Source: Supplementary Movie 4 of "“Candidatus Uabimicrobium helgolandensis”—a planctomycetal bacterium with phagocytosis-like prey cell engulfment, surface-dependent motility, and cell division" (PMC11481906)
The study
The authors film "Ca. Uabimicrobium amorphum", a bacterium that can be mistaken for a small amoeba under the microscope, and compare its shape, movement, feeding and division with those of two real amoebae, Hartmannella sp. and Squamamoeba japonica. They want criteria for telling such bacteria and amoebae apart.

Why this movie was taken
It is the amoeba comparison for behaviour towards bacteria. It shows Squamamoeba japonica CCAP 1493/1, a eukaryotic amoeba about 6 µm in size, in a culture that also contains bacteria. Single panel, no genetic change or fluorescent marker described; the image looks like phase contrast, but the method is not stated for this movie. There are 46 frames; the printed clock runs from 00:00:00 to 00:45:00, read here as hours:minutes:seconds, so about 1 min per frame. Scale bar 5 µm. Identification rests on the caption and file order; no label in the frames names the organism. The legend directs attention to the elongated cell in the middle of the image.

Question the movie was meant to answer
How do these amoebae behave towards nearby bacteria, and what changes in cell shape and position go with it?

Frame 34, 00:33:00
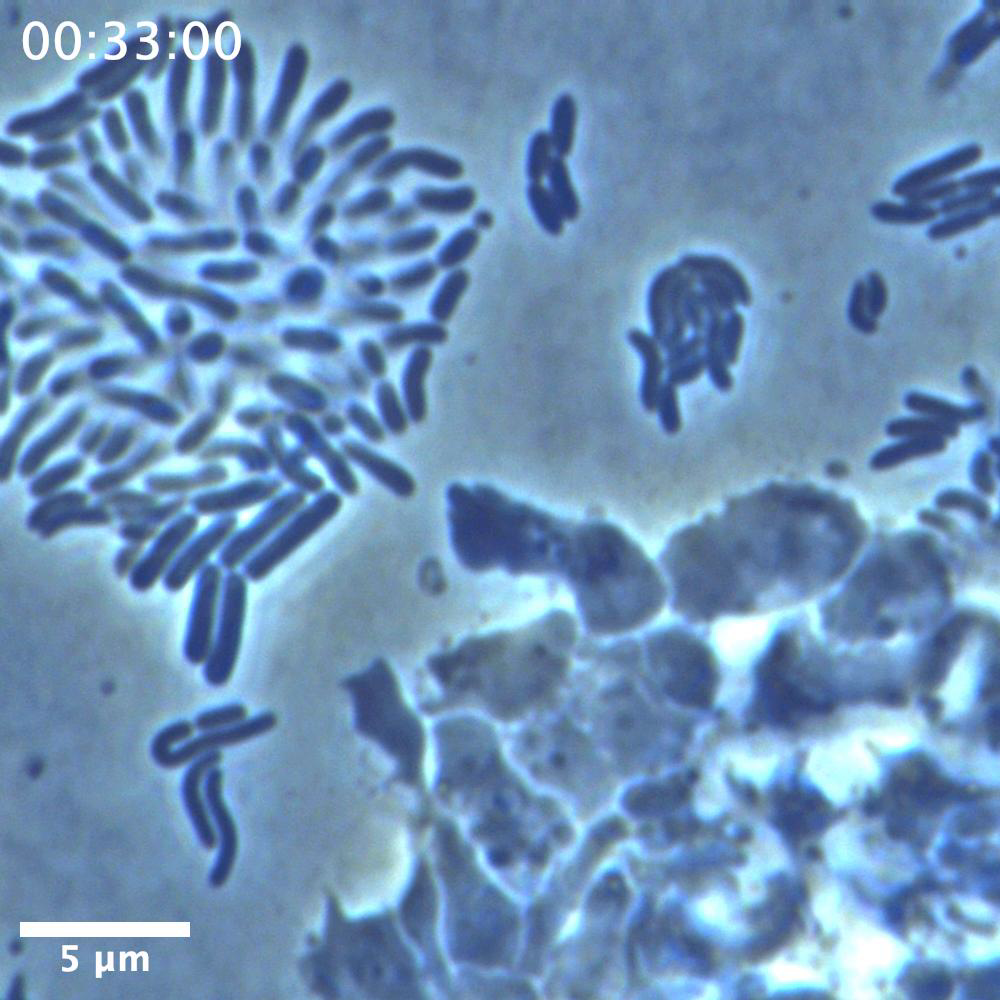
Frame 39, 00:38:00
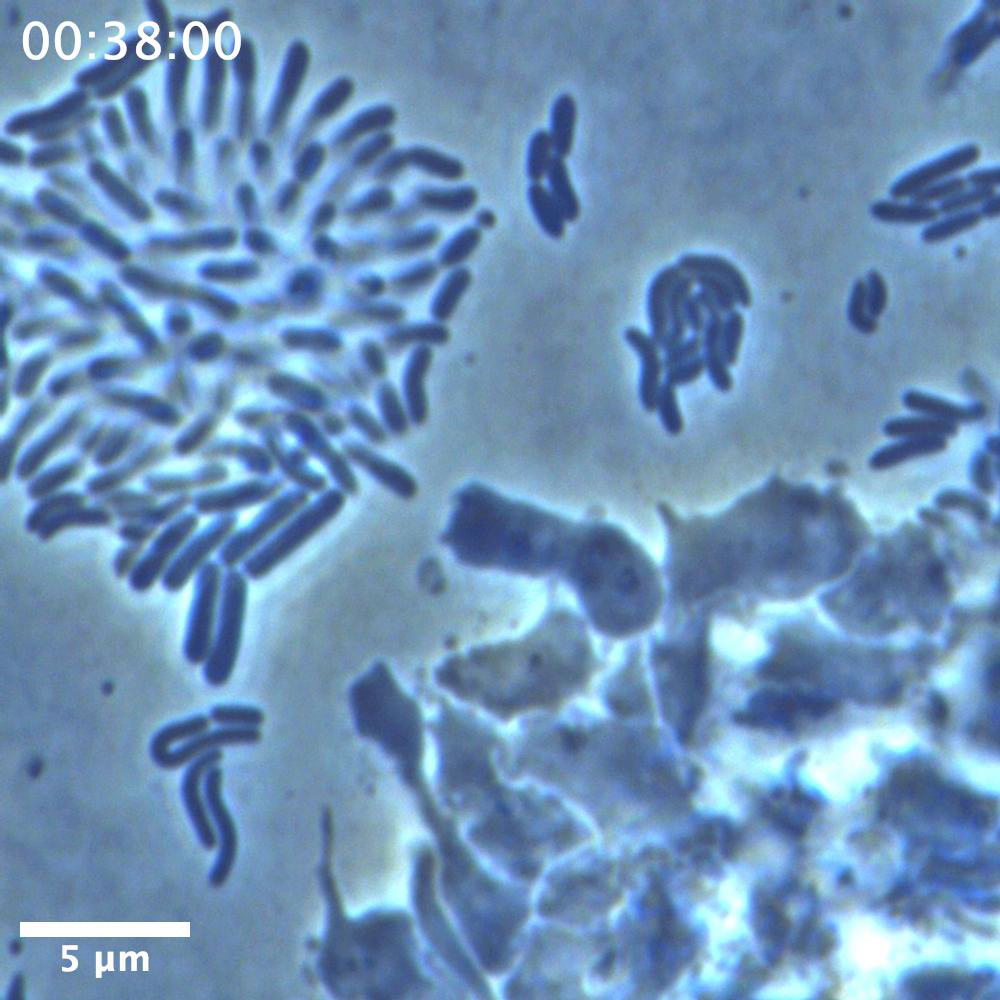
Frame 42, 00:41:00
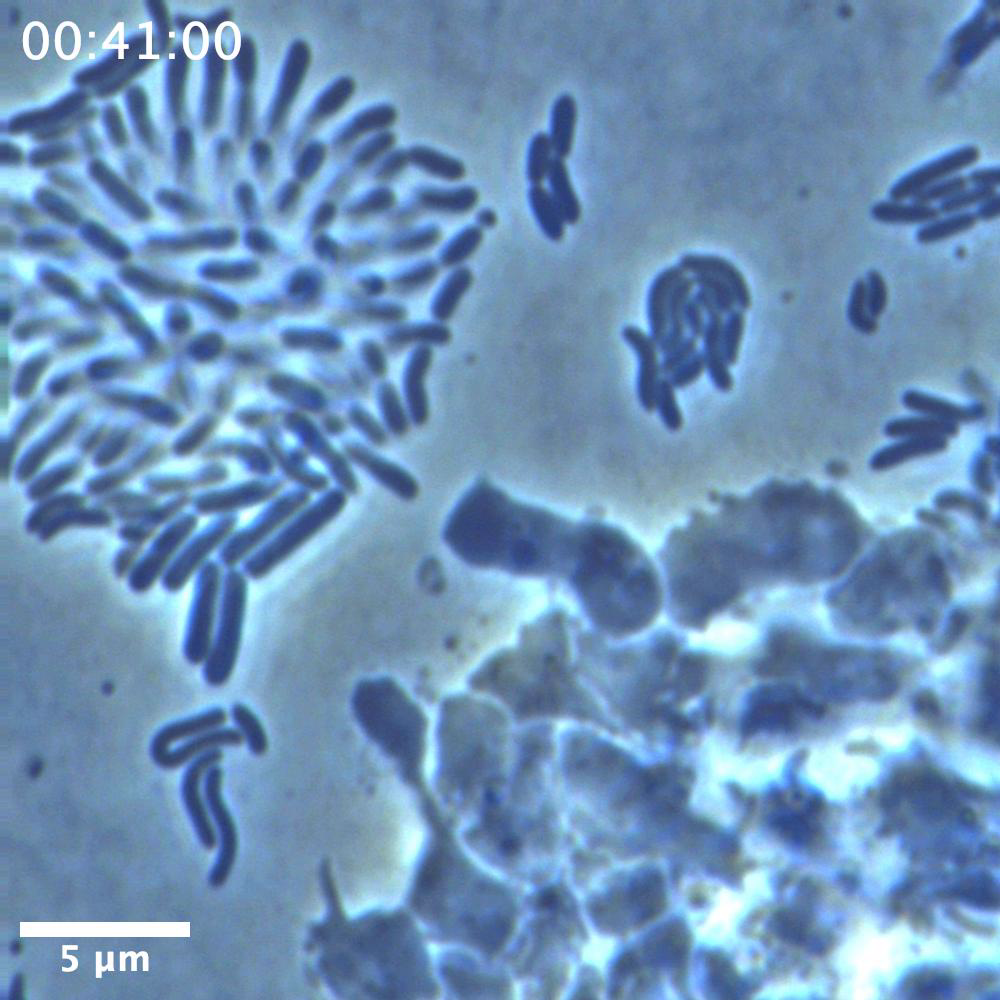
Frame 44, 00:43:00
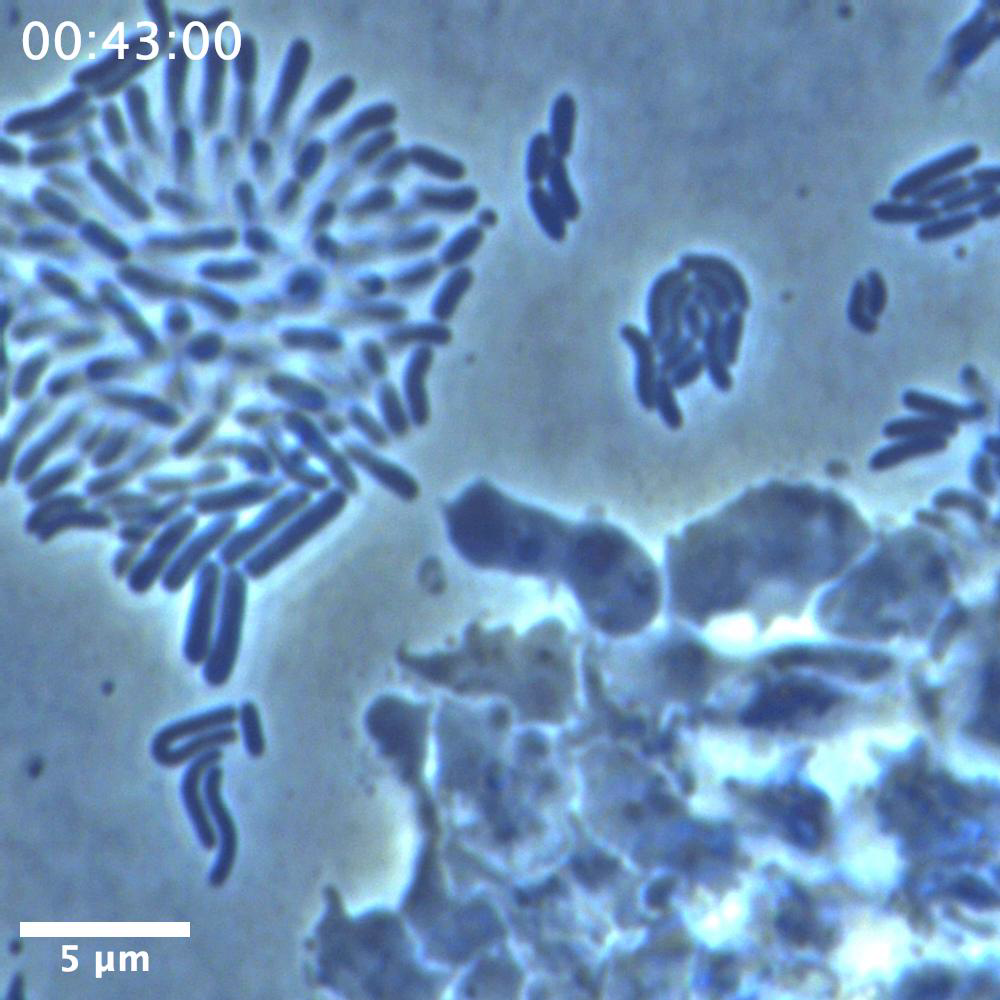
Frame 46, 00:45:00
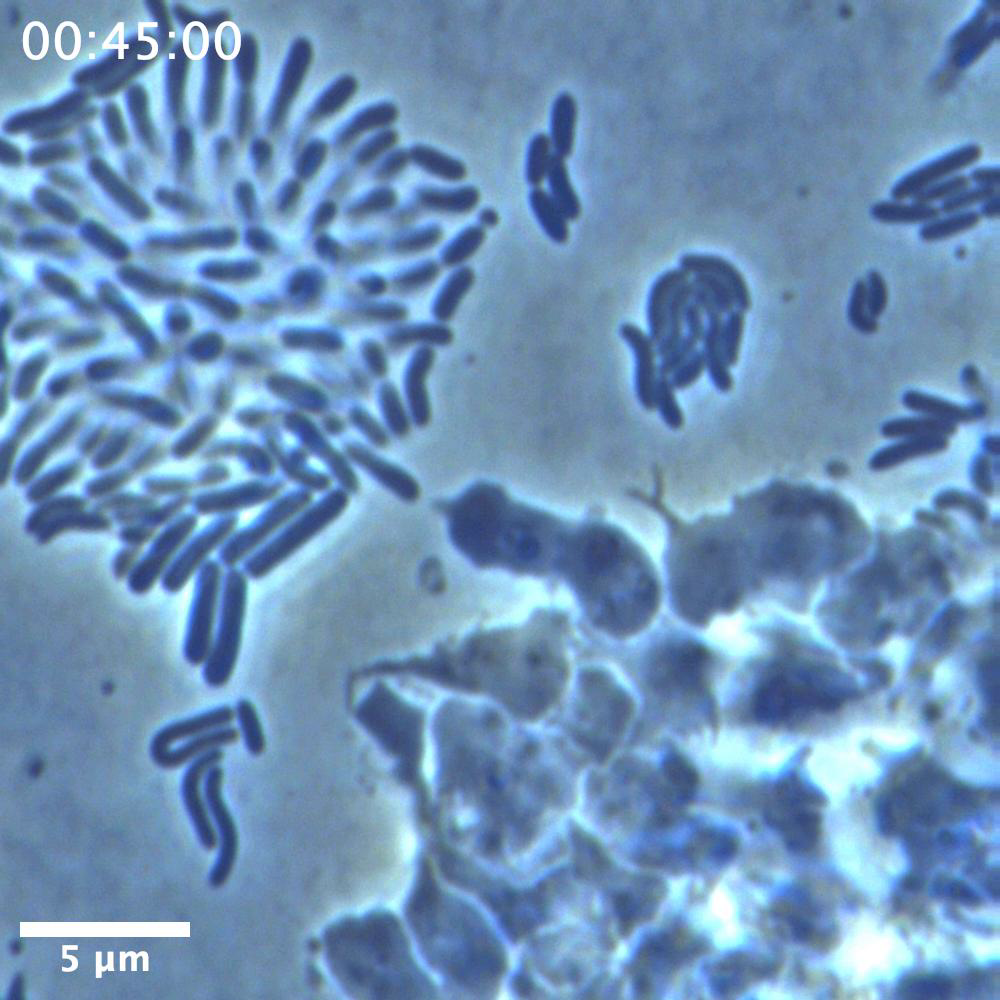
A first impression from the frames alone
A dense round body leaves the lobe that took the rod and parks near the neck. About seven minutes after the rod disappears, a dense body roughly 0.7 µm wide bulges from the back of the outer lobe (00:37), lies clear of it at 00:38 and persists to the end, later with a pale rim. Timing and origin fit a food vacuole. Its size does not easily fit a rod whose exposed part was about 2.4 µm long, so the prey would have to be end-on, folded, broken or partly digested, or the body is something else. Compaction of rod prey this early would be worth documenting.

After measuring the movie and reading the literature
Dark round body appears after amoeba swallows bacterium
In the one filmed meal of a small marine amoeba, a dark round body about 0.8 µm across emerged from the feeding lobe minutes after a rod-shaped bacterium went in; it may well be an ordinary food vacuole, but nothing in the film shows that it contains that bacterium or that the bacterium was compacted.

When an amoeba swallows a bacterium, the prey ends up in a food vacuole that is carried away from the feeding edge. Is the dense round body in the last nine minutes of this movie that vacuole, and does it show unusually quick compaction of the rod? The tests that would decide cannot be run or did not come out for the claim: there is no fluorescence, no depth, no unfed Squamamoeba, and the rod could not be followed inside the lobe. This is one body in one uptake event in one cell.

The body itself is real. It bulges from the back of the outer lobe at frame 38, stands clear by 41-42 and stays to 46. It is visible by eye in 9 of 9 frames and found automatically in 7 of 9. Its width is 0.66-0.84 µm. The image softens by about 12% over frames 34-37, which may affect the apparent onset.

Two of the reader's numbers change. The rod, measured whole before contact, is 2.3 µm long and 0.66-0.69 µm wide. And its disappearance is uncertain: a knob stays at the same lobe corner in frames 30-35 and is gone in 36. It may be the rod's end or only a lobe corner, so the delay is 2-8 minutes, not a firm seven.

The size puzzle weakens. The body is about as wide as the rod, so an end-on or tilted rod, or a piece of one, would fit. Only a sphere would pose a volume problem, and shape in depth is unknown.

Several results go against the food-vacuole reading. The body is no darker than the lobe it left. Bodies of 0.54-0.84 µm were in the cell before the rod was inside. Blobs in the neck scored 12 or more in 3 of 37 earlier frames, though the two that were sized were smaller, 0.60 and 0.48 µm. A pale ringed body left the same lobe in frames 12-18. These may be earlier meals or ordinary organelles. I keep the food vacuole at about 0.5, with a moved or uncovered older body at about 0.3.

The paper reports the uptake, not what follows, in the text and legends read. Fig. S2B, which shows Squamamoeba prey uptake, could not be opened, so that point stays open. The nearest work opened, on Dictyostelium, already follows single bacteria through killing within minutes of ingestion, with fluorescence to prove cargo. What remains here is an ordinary sight in a little-filmed species, with cargo, mechanism and compaction all untested.

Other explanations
1) Pre-existing vacuole, granule or older food body moved or uncovered as the lobe reshaped: about 0.3. For: pre-feeding bodies of similar size, constantly stirring cytoplasm, and a pale neck vacuole (f35-37) that disappears in the frame the body appears. Against: it emerges from the lobe side, and none as large was measured in the neck before (only two earlier neck blobs were sized).
2) A lump of dense lobe cytoplasm, no prey: about 0.12. For: same darkness as the lobe, continuous with it at f38. Against: round, sharp edge for the remaining minutes.
3) Focus or phase-contrast effect: about 0.08. For: 12% focus drop just before. Against: persists and moves at stable focus.
Also not decisive: integrated darkness of lobe plus neck goes from about 322k (f8) to 387k (f33), 341k (f37), then about 349-361k. The rise begins before the rod is in, the fall coincides with the focus change, and phase contrast is not additive. It cannot be counted for the food vacuole.

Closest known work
Nearest, opened: PMC8545105 (passages): Dictyostelium ingesting single bacteria, phase contrast plus fluorescence every 30 s; Klebsiella GFP lost 3.5 min after ingestion in a wild-type example. Same: amoeba, one bacterium, minutes scale. Differs: cargo proven by fluorescence, prey shape not measured. What is left as new here: only the species and an unproven sighting.
Also opened: PMC13143211 (passages): Dictyostelium phagosomes gain Rab7 within minutes; fluid macropinosomes lose about half their volume in 5 min, not a rod-filled vacuole. PMC5719076 (passages): macrophage phagosomes move in towards the nucleus and often pause at 2 µm size; other cell type.
Abstract only: PMC10581180, folding of fungal hyphae inside phagosomes; PMC12407437, E. coli turning coccoid inside human cells by dividing, so not digestion.
No Squamamoeba paper was found.

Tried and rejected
Tracking the rod inside the lobe (f30-37): no rod-shaped contrast. Tip-to-neck kymograph: shows arrival near 2.5-3 µm from f38, no continuous track from the rod. Integrated darkness: confounded. Detector on neighbouring amoebae as unfed controls: scores 6-54 in every frame, many from gaps and bright edges between crowded cells, so unusable. Movies S1 and S3: different organisms. Opening Fig. S2B: refused.

